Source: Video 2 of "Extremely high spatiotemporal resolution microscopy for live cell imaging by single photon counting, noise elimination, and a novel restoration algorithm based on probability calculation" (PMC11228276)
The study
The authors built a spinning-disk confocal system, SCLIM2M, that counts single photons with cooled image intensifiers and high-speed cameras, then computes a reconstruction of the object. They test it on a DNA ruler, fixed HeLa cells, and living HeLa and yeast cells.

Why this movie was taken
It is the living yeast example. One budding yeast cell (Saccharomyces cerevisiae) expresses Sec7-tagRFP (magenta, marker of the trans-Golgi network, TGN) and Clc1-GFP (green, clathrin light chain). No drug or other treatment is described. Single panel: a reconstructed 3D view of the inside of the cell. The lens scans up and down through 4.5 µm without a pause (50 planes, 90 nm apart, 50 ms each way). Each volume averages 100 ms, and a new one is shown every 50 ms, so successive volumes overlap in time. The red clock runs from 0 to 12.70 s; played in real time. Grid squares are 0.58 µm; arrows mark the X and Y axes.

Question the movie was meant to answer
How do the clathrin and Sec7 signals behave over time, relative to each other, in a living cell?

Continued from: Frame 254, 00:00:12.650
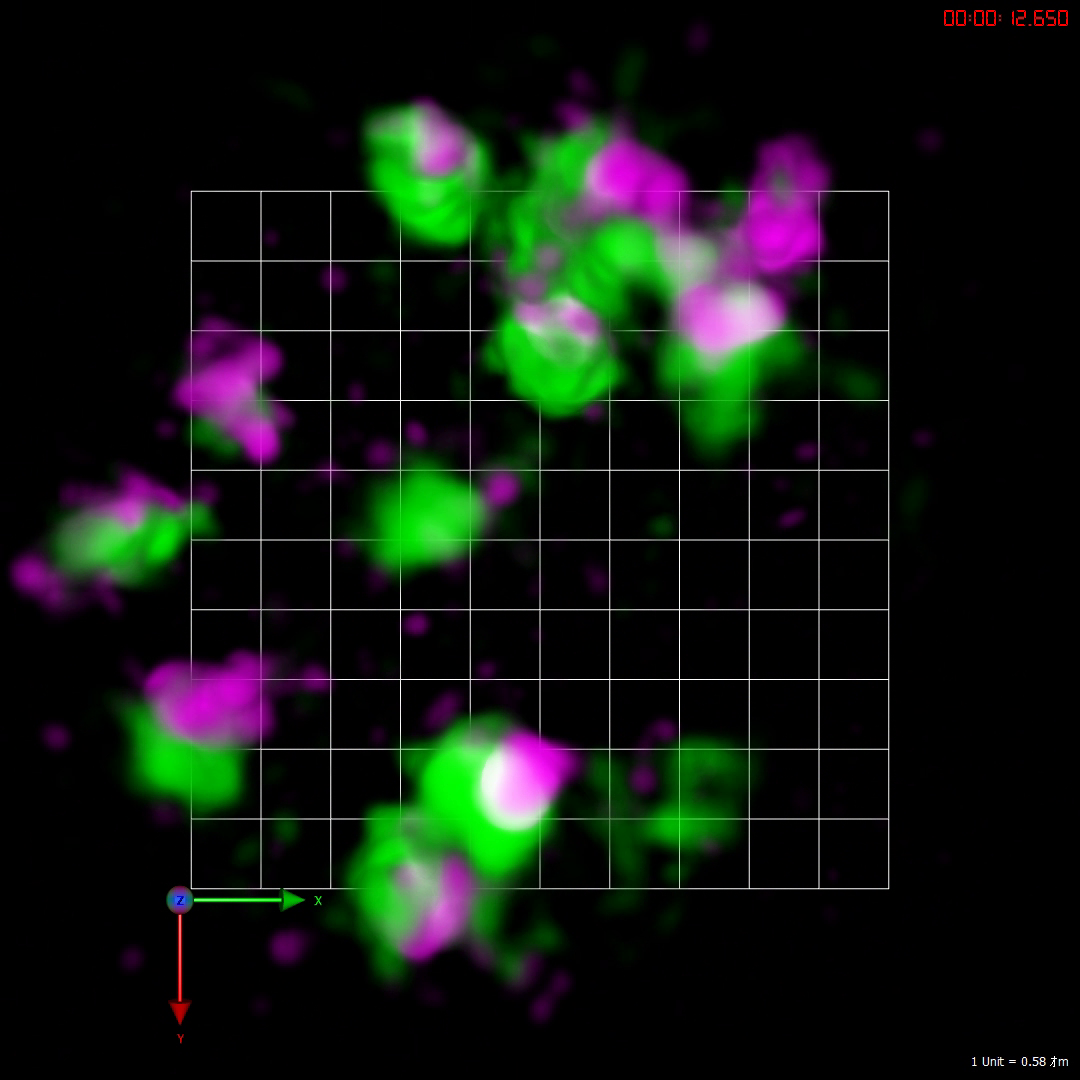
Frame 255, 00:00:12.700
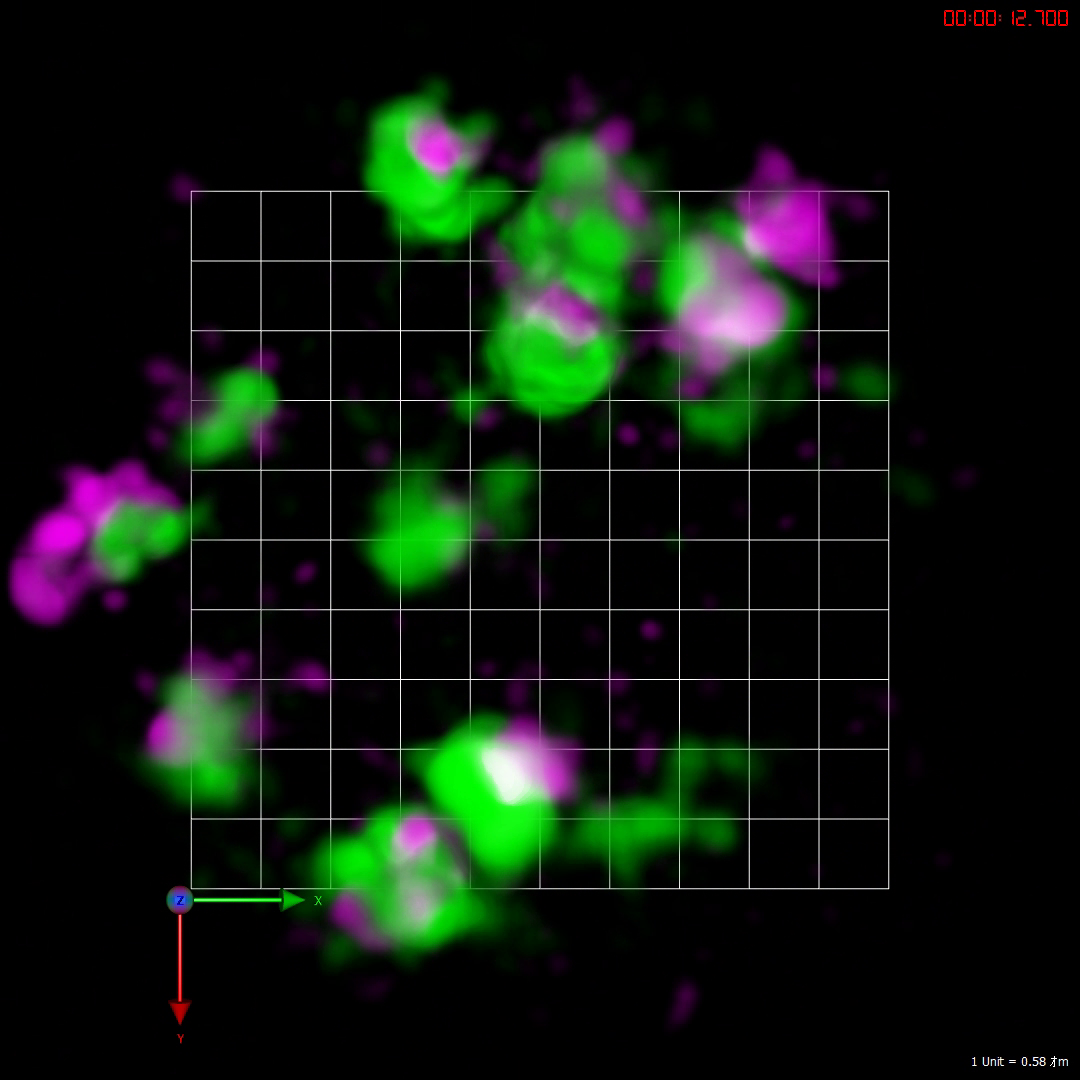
Clathrin and Sec7 trade prominence on several TGN bodies within this last 50 ms, far too fast for real recruitment or release. On the isolated body, strong Sec7 shrinks to edge patches while clathrin spreads over its former place. The upper left-hand body likewise shows mainly clathrin, yet its lower partner brightens to a Sec7 arc around persistent clathrin. Such opposite swings suit turning, depth or photon noise, so the isolated body has not completed a handover.

The inner-end body keeps both proteins, with more overlap and a weaker clathrin lobe beneath. The interior compartment stays clathrin-rich. The wrapped cisternae remain touching, and diffuse clathrin beside the brighter one now forms a strand reaching its coat; carriers or a brief contact could explain this.

Across 12.7 s, the clearest behaviour is coexistence of Sec7 and clathrin in partly separate, shifting zones. A sustained rise in overlap supports recruitment on the inner-end body. The lower left-hand body carried clathrin on and off from the start, so it shows no new recruitment. The middle body of the crowded group lost about half its visible Sec7 after about 6.5 s, a possible late handover, but bleaching or masking could contribute. Neither Sec7 release nor carrier budding is established.

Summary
In budding yeast, scattered Golgi cisternae mature one by one. At the TGN stage, Sec7 activates Arf1, whose adaptors recruit clathrin. This cell begins with Sec7-rich bodies, probably younger, beside cisternae carrying both proteins and clathrin-dominated regions (0 s). On the inner-end body of the crowded group, clathrin overlaps under 10% of the visible Sec7 area for most of the first 2.5 s, about a quarter from 4.5 s, and mostly 45–80% from 6.25 s until near the end. The lower left-hand body carries clathrin on and off from the start, nearly none at 6.3–6.9 s, and about as much late as early. The isolated body mostly has clathrin beside it, not over it, from about 10.4 s. The two wrapped cisternae keep both proteins while touching and separating; the brighter one often holds Sec7 at one end (4.25, 8.75, 12.70 s). A clathrin-rich compartment enters view in the interior from about 9.0 s and intermittently shows Sec7, as at 10.85 s. Clathrin bulges and spots beside the brighter wrapped cisterna twice look like budding (2.45–2.75 and 11.30–11.55 s), but none is traced leaving. Single-volume swings are too fast for maturation; turning, depth and photon noise probably contribute.

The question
Partly. The two proteins coexist on many TGN bodies in overlapping but partly separate zones that shift within fractions of a second (4.25, 8.75, 10.85, 12.70 s). The inner-end body gains clathrin over several seconds while its Sec7 area falls only slightly, which fits earlier work in which clathrin gathers on compartments that already hold Sec7 and peaks later [PMC6703704]. Other bodies gain clathrin only briefly, already had it, or gain it too late to judge. No body shows an unambiguous handover, because Sec7 compartments last a few minutes and 12.7 s covers only part of that. Across the cell, visible Sec7 area falls by about 30% and breaks into more specks, while clathrin area rises by about a quarter. Bleaching of the Sec7 label could mimic part of the Sec7 loss. Carrier release is not established.

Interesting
First, the Sec7-rich body in the middle of the crowded group keeps its Sec7 area until about 6.5 s, then loses about half by 9.5 s and stays low, while clathrin bordering it roughly doubles. The inner-end body next to it loses only about 15%, so uniform bleaching does not easily explain it. This could be a real late handover. Confidence is low to moderate, because clathrin may mask Sec7 in this view and Sec7 brightened again briefly at 12.5 s. Longer tracking with swapped fluorophores and a bleaching control would test it.

Second, Sec7 sits at one end of the brighter wrapped cisterna, with clathrin opposite. Clathrin may assemble on membrane that Sec7 is vacating, or each may occupy a stable domain; segregated early and late zones within one yeast cisterna have been reported [PMC6703704]. Confidence is moderate. Adding AP-1 or GGA markers and imaging in two colours with more photons would test this.

Third, the wrapped cisternae touch and part repeatedly: together for much of 5.5–7.8 s and from about 11.45 s to the end, apart at about 3.4–4.4, 8.5–9.75 and 10.05–10.6 s. Tethers or chance crowding could explain this. Separation is fairly certain, its purpose unknown. Photoconverting cargo in one cisterna would test exchange; tether mutants would test attachment.

